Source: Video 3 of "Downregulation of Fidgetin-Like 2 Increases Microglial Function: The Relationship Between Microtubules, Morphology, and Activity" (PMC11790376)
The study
The authors culture primary microglia isolated from mixed glial cultures of 2-day-old Sprague-Dawley rats, lower FL2 expression with siRNA carried in silica nanoparticles, and test what FL2 does in microglial shape and function.

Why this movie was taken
It is the FL2 siRNA (SiFi2, 20 nM) condition of a basal motility assay, in which no directional cue was added; companion movies show PBS control and non-targeting siRNA (SiCon) cells. Imaging began 24 h after treatment. Single panel, greyscale, with no fluorescent marker described; it looks like phase contrast, but the paper does not state the mode for this assay. One region near the middle of a well in a plastic 24-well plate, 10X, one image every 10 min for 6 h (37 frames), played at 3 frames per second. The image series were stabilised to correct drift. No scale bar or clock is printed.

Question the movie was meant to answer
How do microglia treated with FL2 siRNA move over 6 h, in speed, direction and net displacement, for comparison with the control-treated cells?

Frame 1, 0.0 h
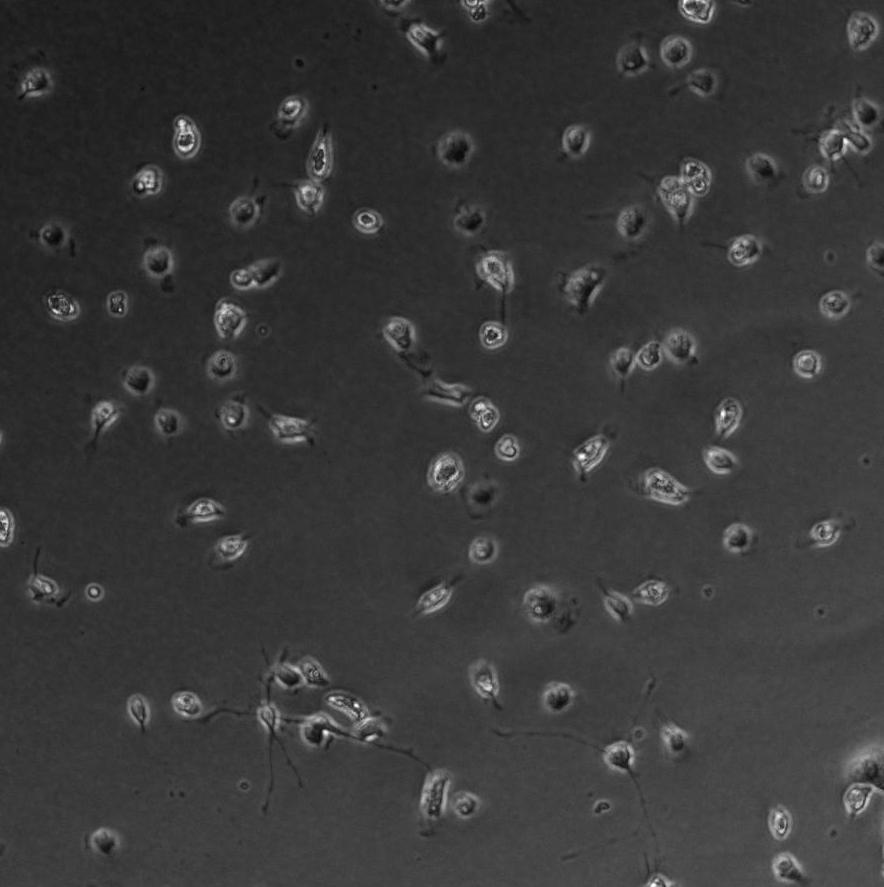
These are primary rat microglia, the brain's resident macrophages, sparsely plated so that most have open substrate to crawl on. A microglial cell normally moves by pushing out an actin-rich front, gripping the substrate and contracting its rear, while microtubules carry cargo, support processes and help regulate protrusion and adhesion. FL2 severs microtubules; in other migrating cells it trims dynamic microtubules near the leading edge, and its loss can speed movement. With FL2 siRNA given 24 h earlier and no directional cue, the assay asks how fast these cells wander, how often they turn, and how far they get. Knockdown itself cannot be seen here.

At the start the population is mixed. Many cells are compact and rounded, some with bright phase halos that suggest thick, weakly spread bodies. Others are spindle-shaped or have one or two short processes, as near the middle of the close-up, so they are already polarised, though a still image cannot say which end leads. A few cells touch or sit in pairs. Two cells in the lower part of the field hold long, thin processes several body lengths long; they may be ramified microglia, or other glia left over from the mixed culture. Without control cells, none of these shapes can be attributed to FL2 loss.

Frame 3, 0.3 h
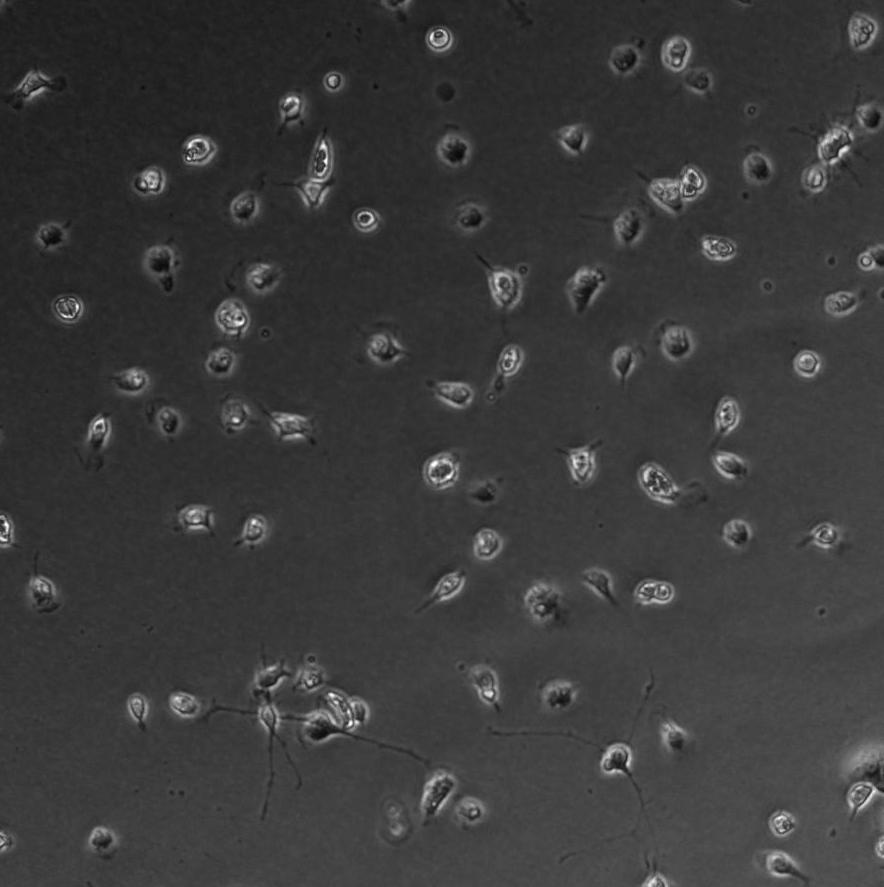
The adherent microglia are mostly remodelling in place: over 20 minutes they rebuild their protrusions faster than they carry their bodies anywhere. Near the middle, a spindle-shaped cell becomes triangular, with two processes at its broad end, and keeps that shape. Its larger neighbour extends a thin process that then flares into a flat tip, probably actin-driven spreading onto new substrate. One neighbour is already crawling: a compact cell stretches, with a flat tip ahead of it, and is compact again more than a body length away, trailing a thin beaded strand. Higher up, another cell shifts part of a body length toward its process as that process fades and a new one appears behind it, so the first was either its front or a tail it has reversed onto. Two cells joined by a process have separated.

Several small, bright, round cells vanish or appear between successive images. They are probably loosely attached or floating cells carried by the medium, so their jumps should not be counted as crawling. The long-process cells keep their bodies and main branches nearly fixed, as expected if stable microtubules support those branches. Without controls, none of this turnover can be assigned to FL2 loss.

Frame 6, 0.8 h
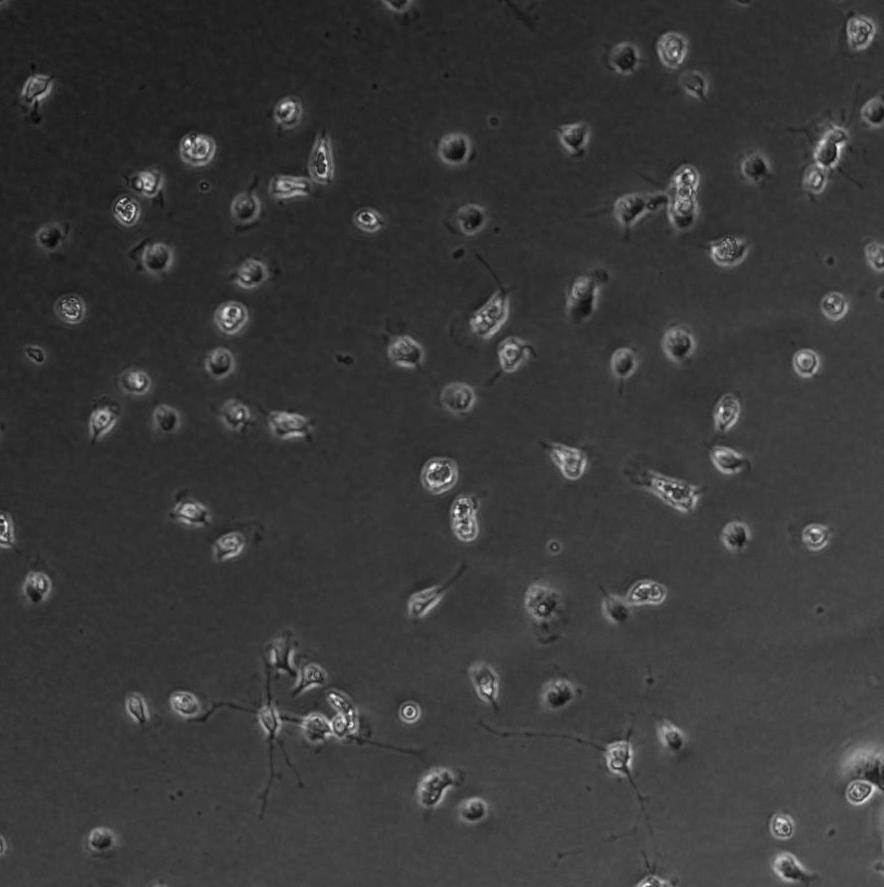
Several microglia have now gone from reshaping to crawling, but only about a body length or less in 30 minutes, and in no shared direction. In the upper middle, one cell moves its body away from a long, thin process that stretches behind it, while a faint, flat sheet spreads at the opposite end. That process is therefore a tail, probably held by lingering adhesion while actin-driven protrusion advances the front. Reversal is already under way too: on the left, a tailed cell is about a body length from its first position at 0.5 h, with its tail now pointing back, and by 0.8 h it has returned and its tail is on the other end again. A lower spindle cell also swaps its tail from one end to the other as its body shifts away from the new tail. The triangular cell lengthens toward one of its two processes, as if one front had won.

Contacts change too: a flat cell and a round neighbour give way to one elongated, two-lobed body, which could be close apposition or engulfment. The long-process cells' branches are less fixed than I suggested: the right-hand one's upward branch thins until only a short stub at the cell body and a small separate remnant are visible.

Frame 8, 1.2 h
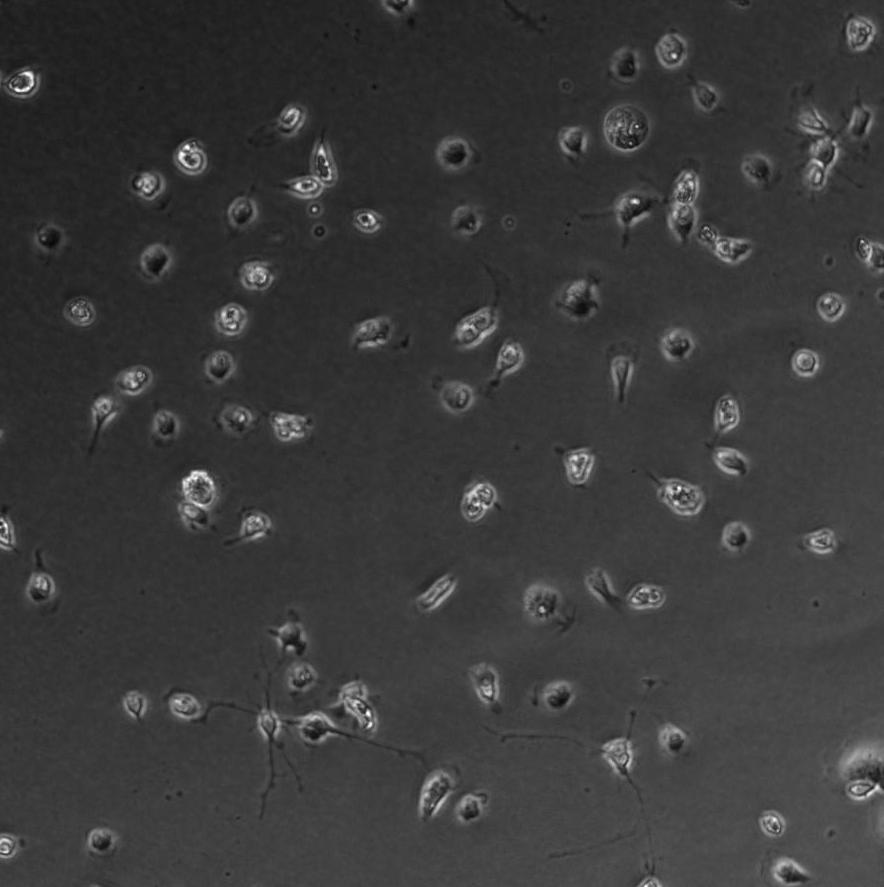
More microglia now carry their bodies forward, but the movement is stop-and-go and shares no direction. Near the middle, one cell advances about a body length and leaves a small trailing remnant behind. The long-tailed cell beside it creeps on the same way while its tail thins, consistent with continued traction at the front and a slowly releasing rear. Another forms a broad end opposite a narrowing tail, a front-rear shape that probably reflects actin protrusion at one end and actomyosin contraction at the other.

Other cells lose extensions without getting far. The large elongated cell draws in a broad end to a thin strand and becomes compact, and the lower spindle cell absorbs its tail, leaving a short rod. The triangular cell shortens the process I took for a winning front and shifts slightly away from it, so that process was probably transient or trailing.

On the left, an attached cell that had been smooth and spread loses its clear outline and becomes bright and granular in place, probably because it is dying. Large, granular round cells also appear abruptly, and bright ones jump or vanish; these are probably loose cells, possibly dying. Such jumps would inflate speeds if tracked.

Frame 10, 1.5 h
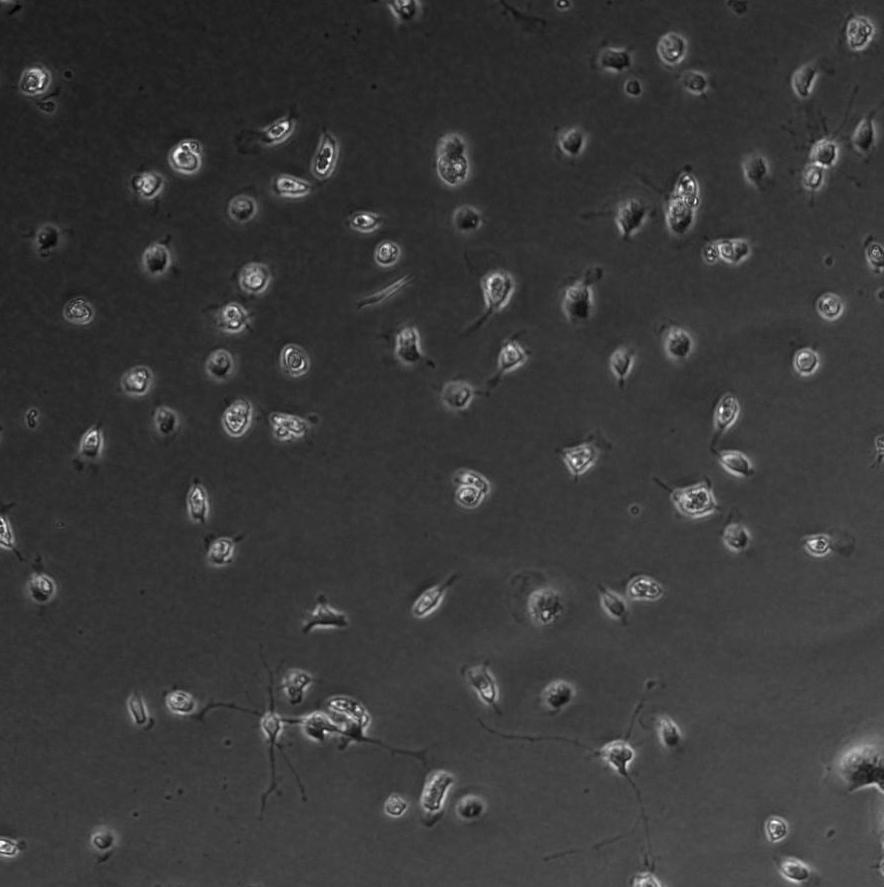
Several microglia are now reversing, so distance travelled need not become net displacement. The long-tailed cell in the upper middle carries its body about a body length back toward its former tail, which fades as a new tail forms at the opposite end. The tailed cell on the left again moves toward its old tail as that tail shortens, its second trip in the same direction. Such flips suggest that actin-driven protrusion and rear contraction swap ends, with microtubules possibly helping to set the new axis; without controls, I cannot link this to FL2.

Other cells travel without reversing: one leaves the upper-right cluster in the first 10 minutes, then nearly stops, while a small angular cell that has left the neighbourhood of the left long-process cell keeps crawling away from it. The triangular and large polygonal cells mostly spread in place.

The bright granular body has gone while the microglia beneath it persists and elongates, supporting a loose cell. The right-hand long-process cell's upward branch lengthens from its stub and again nearly reaches the remnant, so it either regrew or had only thinned.

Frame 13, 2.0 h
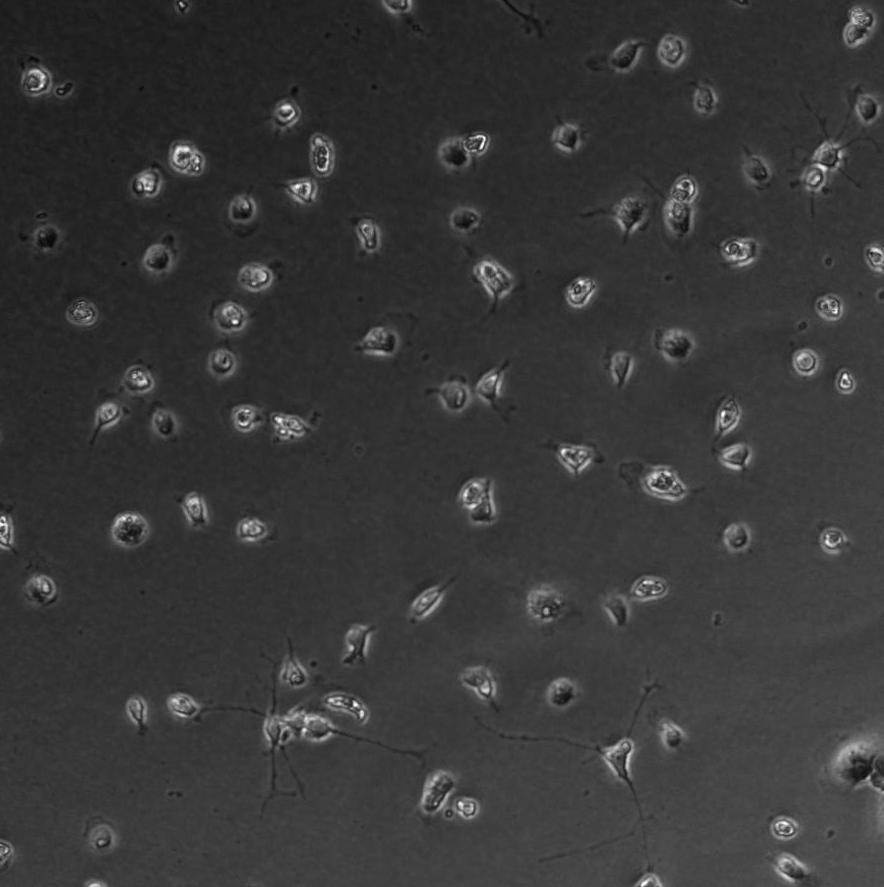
Several microglia now turn protrusion into real displacement, up to about a body length, though still without a common heading. The polygonal cell breaks from spreading in place: for 20 minutes it mostly reshapes, then a broad, flat sheet spreads where its long process had been, the body shifts that way, and a thin tail is left opposite. This is probably actin-driven protrusion winning at one end, with rear contraction following.

Persistence varies between cells. The lower triangular cell, which came from beside the left long-process cell, keeps going away from it while changing from broad to elongated. The left tailed cell does the opposite: it finishes its outward trip by 1.7 h, then comes back more than a body length, dragging its tail behind it. A cell nearer the middle moves outward for 20 minutes, then partly returns. At the site of another cell with a blunt process, a round, bright body is all that can be seen, and then it elongates. The cell may have rounded up as it lost adhesion, or a loose cell may have settled on it; this interval cannot tell the two apart.

The touching pair swivels but keeps two outlines, so contact fits better than engulfment. The long-process cells still hold their bodies in place.

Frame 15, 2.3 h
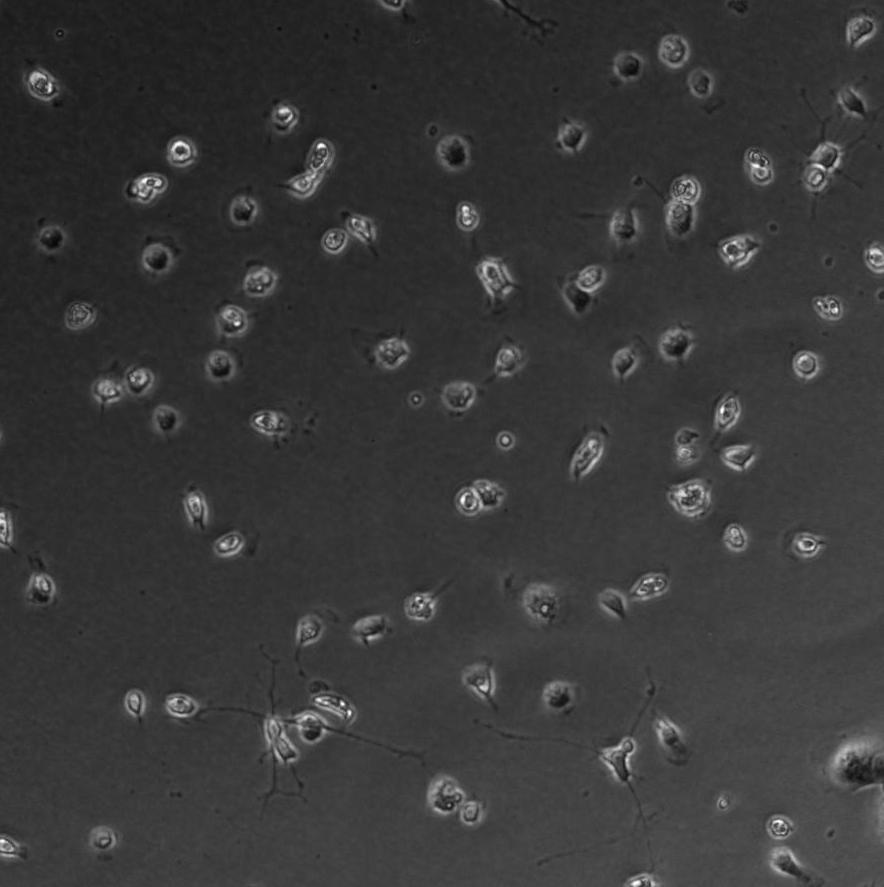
Protrusion and body movement are loosely coupled here: some microglia convert a front into fast travel, while others abandon one. Above the left long-process cell, a triangular microglia stays put for 10 minutes, then moves more than a body length in the next 10, trailing a thin tail back to where it sat. That lag and jump fit actomyosin pulling the body forward once rear adhesions yield.

The large polygonal cell does the opposite. Its broad sheet collapses first, then the body rounds and shifts toward its former tail, so that front was transient. Near the middle, another cell moves away from its neighbour with a short tail behind.

Attachment is changing as well. At least three compact, dark, flat cells that had hardly moved become bright and refractile within this interval. They have probably rounded up and loosened, perhaps as they die, although a loose cell landing on top would look similar. The blunt-process cell's site now holds two bodies, one bright and one dark. On the left, a round microglia extends to touch the cell that turned granular; then one elongated cell remains beside scattered fragments. Engulfment is possible, but the dead body may simply have detached. The long-process cells remain anchored.

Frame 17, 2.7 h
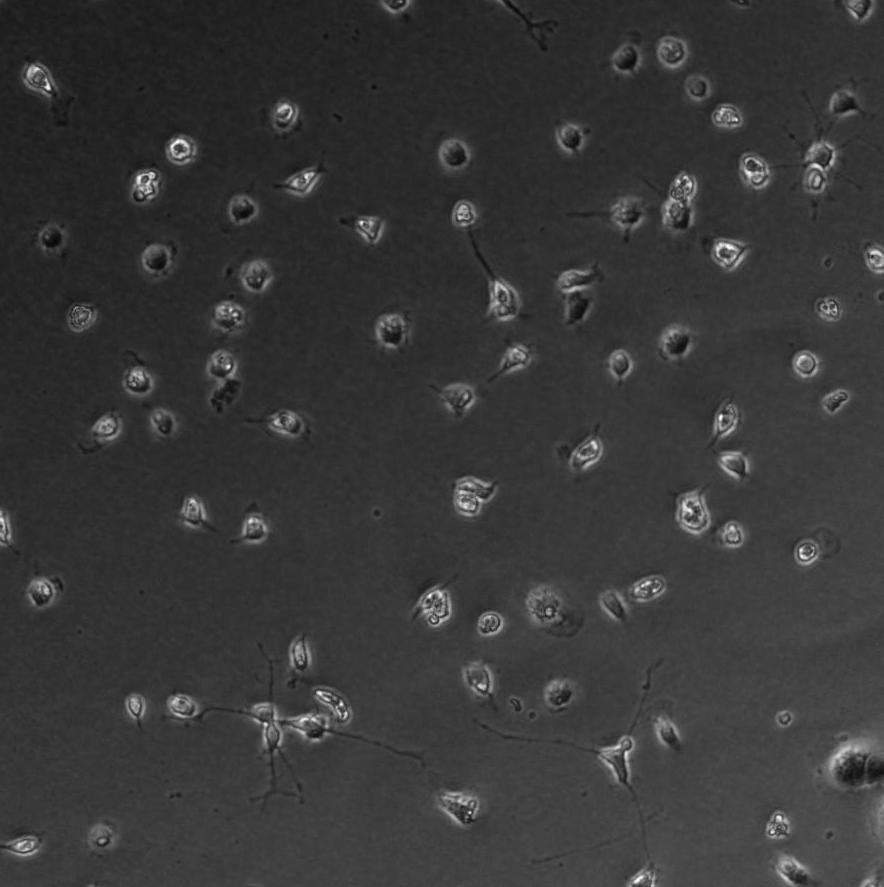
Several microglia couple protrusion to short bursts of displacement, again in different directions. The left tailed cell first narrows against its neighbour, then moves more than a body length away in 10 minutes; another jumps nearly a body length, then mostly reshapes, leaving a tail behind. This start-stop rhythm fits brief actomyosin-driven advances limited by adhesion. Not all travel is to and fro: the small cell that left the left arbor reaches the lower spindle cell, more than four body lengths from where it was at 0.8 h, and the two now form a crowded pair.

In the upper middle, an angular cell gains a process about two body lengths long, reaching one of the newly bright, compact cells within 10 minutes, while its own body barely shifts. Because the body had not been at that contact, this is probably a new extension rather than a trailing tail, though the compact cell might contribute.

The elongated microglia beside the fragments advances onto them, dragging a tail, and they are no longer separately visible. In the same first 10 minutes a dark granular clump settles nearby, so dispersal of the dead cell's remains is at least as likely as uptake. Near the left long-process cell, a contacting body shifts across the branch junction while the branches largely persist, suggesting a mobile neighbour on an anchored arbor.

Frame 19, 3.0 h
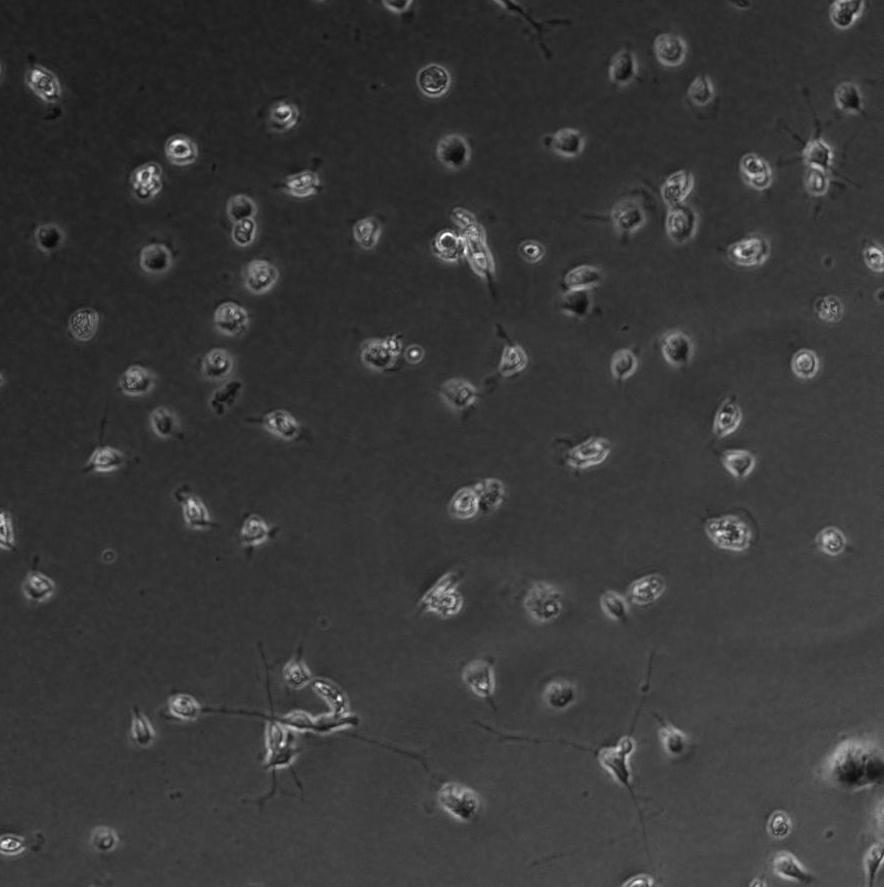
A long protrusion has now turned into travel: the upper-middle microglia with the process touching a small round cell pulls its body more than a body length along it in 20 minutes. The process shortens as the body elongates and closes on the round cell, leaving a new tail opposite. This supports my view that it was a leading extension rather than a tail; probably its tip held while actomyosin hauled the body forward.

On the right, the large granular microglia sweeps onto its smaller neighbour's position within 10 minutes, dragging a thin tail, then withdraws the tail and rounds up. The neighbour is no longer distinguishable, so uptake, covering or detachment are all possible. Another right-hand cell moves into its faint sheet early, then stays.

At the left long-process cell, the contacting body flattens along the branch and a curved neighbour reaches it, while the outer branches persist. The touching pair again shows two outlines, favouring contact.

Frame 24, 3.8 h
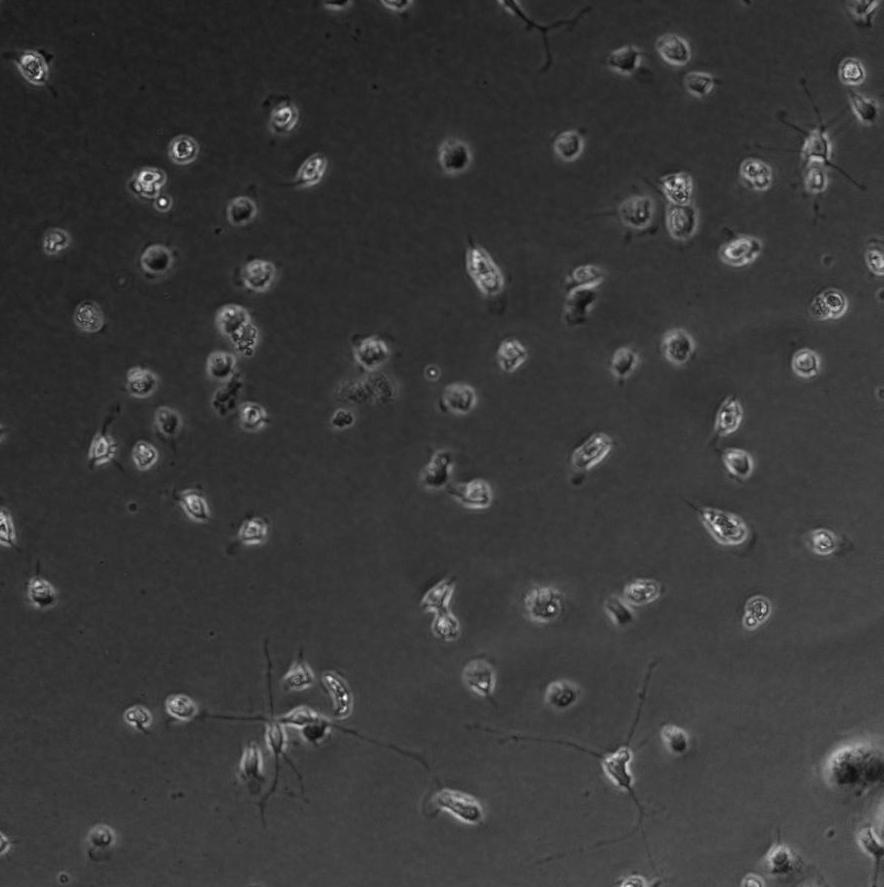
Microglia keep repolarising faster than they get anywhere. The upper-middle cell that hauled itself along its process first keeps a long tail for about 40 minutes, then, in the last 10, loses it and shifts toward the former tail, leaving a thin point at the opposite end. This probable polarity reversal fits actin protrusion and actomyosin contraction exchanging ends. The large granular microglia on the right forms a tail and moves back and forth, yet finishes near its starting position. The left tailed cell ends its longest outward trip at 3.5 h and turns back.

These shifts also test what became of the two compact neighbours. As each microglia draws back, no cell is left where its neighbour had sat, so simple covering is ruled out. Neither microglia's outline has grown, although each neighbour covered about half as much area; this leans toward detachment but does not exclude uptake.

The pair near the middle now sits as two cells joined by a thin process, strengthening contact over engulfment. Around the left long-process cell, a contacting body moves off the junction while the outer branches persist.

On the left, a microglia retracts its processes and approaches the persistent granular clump late on; debris attraction is possible, but one approach cannot show it. New granular patches appear beside other cells within 10 minutes, probably settled debris, since the adjacent bodies survive.

